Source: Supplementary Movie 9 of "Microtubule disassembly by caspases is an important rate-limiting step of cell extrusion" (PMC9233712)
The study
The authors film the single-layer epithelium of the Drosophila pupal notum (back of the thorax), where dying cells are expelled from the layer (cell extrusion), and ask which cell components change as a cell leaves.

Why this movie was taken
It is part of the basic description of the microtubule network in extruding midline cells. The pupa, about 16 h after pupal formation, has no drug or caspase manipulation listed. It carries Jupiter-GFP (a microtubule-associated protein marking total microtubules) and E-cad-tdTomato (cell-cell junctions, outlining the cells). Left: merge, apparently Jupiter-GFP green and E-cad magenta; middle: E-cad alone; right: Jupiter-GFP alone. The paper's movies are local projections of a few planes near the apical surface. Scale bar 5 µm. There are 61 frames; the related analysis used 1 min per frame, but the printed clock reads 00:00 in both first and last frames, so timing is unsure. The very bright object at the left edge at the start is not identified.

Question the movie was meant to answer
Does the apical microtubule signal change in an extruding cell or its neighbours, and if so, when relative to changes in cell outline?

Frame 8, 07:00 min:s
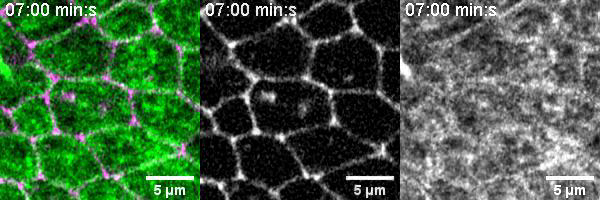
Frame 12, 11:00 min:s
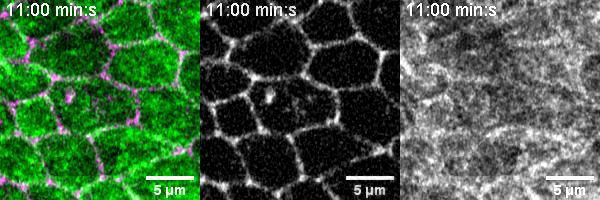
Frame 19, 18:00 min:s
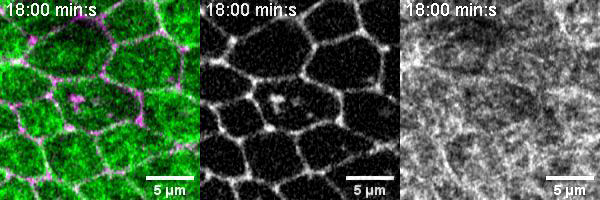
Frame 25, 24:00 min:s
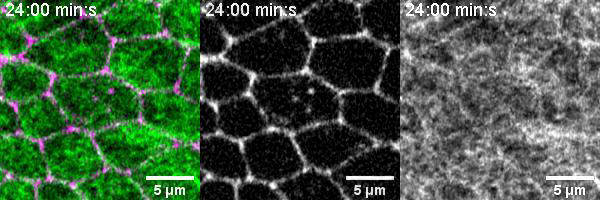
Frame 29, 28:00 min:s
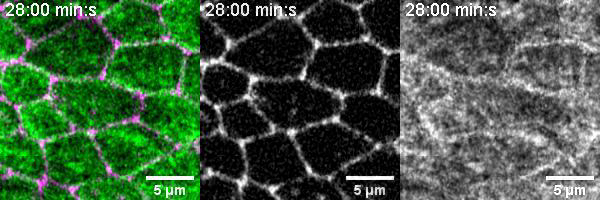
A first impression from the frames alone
Apical microtubules thin gradually while the outline is still broad, then drop again as constriction starts. Seen: Jupiter-GFP in the central apex matches most neighbours at 0 min, is patchier and dimmer from about 7-11 min, and is low over most of the apex at 29-33 min while E-cadherin still encloses a broad polygon. It is darkest at about 38-39 min, when the outline begins to shrink. Inference: a first slow loss could soften the apex or remove its resistance to compression, and a second loss accompanies contraction. Microtubules moving below the projected planes, or a sinking apex, could give the same signal. The order does not establish cause.

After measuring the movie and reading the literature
Microtubule signal fades before a dying cell shrinks
In one dying fly cell the apical microtubule signal fell gradually while the outline was still broad, but one of six neighbours dimmed as fast without leaving, tests for a lead over shrinkage disagreed, and the source paper already plots a small early decline.

A dying cell in the fly pupal back leaves its layer by shrinking its apical face. The first reader proposed that microtubules thin while the face is broad, then drop again as shrinkage begins, perhaps softening the cell.

The claim's key tests split or failed. The second drop is not separable from one steady decline. The lead over shrinkage depends on the measure: the neighbour-normalised signal bends at frame 12 and the outline at 35-36, but raw signal bends at 38; cross-correlation peaks at zero to four minutes for the ratio and five to nine for raw signal. Part of the first fall in the ratio comes from neighbours brightening. One of six neighbours declined at least as fast and stayed; another was low throughout. Low signal alone therefore does not foretell shrinkage.

What is seen, in one cell, is a gradual fall of the neighbour-normalised signal from 0.95 to 0.71 by frames 31-35 and about 0.63 later. Area stayed near 4,000 pixels through frame 30 before breaking at frame 34-35. About 65-75% of the loss came before that break, with a wide interval. Neighbours did not dim together, so bleaching is not the reason.

Other movies do not repeat the early part. An EB1-GFP cell lost little before frame 25, then fell sharply around constriction; a tubulin-mCherry cell showed no steady early loss. A caspase movie could not be ordered.

The paper holds most of this. Fig. 3d seems to show this cell, already partly dark in a broad outline. Fig. 3e averages 24 cells and plots signal and perimeter drifting down together before onset, with flat controls. The authors call the events concomitant, with no significant lag. After caspase-9 activation, signal is flat until onset. Their response letter puts control fluctuation at 4-5%, though its one example Jupiter-GFP cell swings about 15% by eye.

The best reading is the known depletion starting gradually in this cell, mixed with fluctuation; slow focus or projection change is not excluded. Loss of polymer, a caspase cause and softening are untested in this movie. The nearest opened work outside the source, a review of drug-treated apoptotic cells, already describes early microtubule loss. What is left as new is one cell's proportion, not a general order. Separate onset detection in the authors' 24 extruding and 21 control cells, with z-stacks and a volume marker, would settle it.

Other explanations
(1) Spontaneous fluctuation preceding extrusion by chance; about 28% for the early part. FOR: 1 of 6 neighbours falls as fast, another is steadily low at about 0.69; reviewer 3 raised such neighbours; in Figure R1 D' a single non-extruding Jupiter-GFP cell swings, by eye, roughly 1090-1265, about 15%. AGAINST: the authors state 4-5% in controls against 15-30% in extruding cells and transient rather than persistent change; average controls are flat. 
(2) Focus or local projection, including a sinking or doming apex; about 12%. FOR: three 0.5 µm planes chosen from E-cad; the authors admit the projection can enhance fluctuations. AGAINST: junctional E-cad stays sharp; the trend lasts about 35 frames. No volume marker, so not excluded. 
(3) Microtubules moving deeper; about 4%. AGAINST: basal signal also falls during extrusion; optoDronc cells show no relocation. These address onset and later, not the early phase. 
(4) Bleaching or display scaling; about 1%: neighbours do not dim together. The early rise of neighbours inflates the first ratio step.

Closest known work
PMC9233712 (source, opened): same experiment, probably the same cell; depletion and a slow pre-onset mean decline are plotted. Differs: authors conclude no lag. Left as new: only that in one cell an estimated 65-75% of the loss comes before the area break, without a demonstrated lead. 
PMC5713361 (opened): review; microtubules depolymerise early, before actomyosin contraction, in 'irregular' apoptosis. Same order; differs in drug-treated cells, not live extrusion. 
PMC4064686 (opened): apical microtubules in the fly salivary placode reorient, generally before apical constriction. Similar timing; differs because they reorganise and their loss impairs constriction. 
PMC5653239 (abstract only): microtubules maintain junctions in neuronal delamination. Different event.

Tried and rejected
First segmentation split the central cell along E-cad spots; labels merged and re-tracked. Neighbour 14 was lost in tracking and distorted the first normaliser, so neighbours 13, 18, 23 and 25 were used. Automatic segmentation of Movies 10 and 11 was unusable; keyframe polygons used. Loss starting in the right half: left/right 1.02/0.89 at frames 1-5, 0.85/0.70 at 16-20, 0.59/0.62 at 36-40; not pressed. Medial E-cad spots fade: sampled 99th percentile 136-233 to frame 25, 56-103 from frame 29; not pursued. Correlation of ratio with area is 0.60 over frames 1-50 and 0.40 over 1-35, so area and signal are not independent even early. Six of ten searches were used; among hits read by title and opening, only the source concerned this order in extruding notum cells. Correction: my first draft counted Movie 10 as a partial repeat of the early loss; it is not.

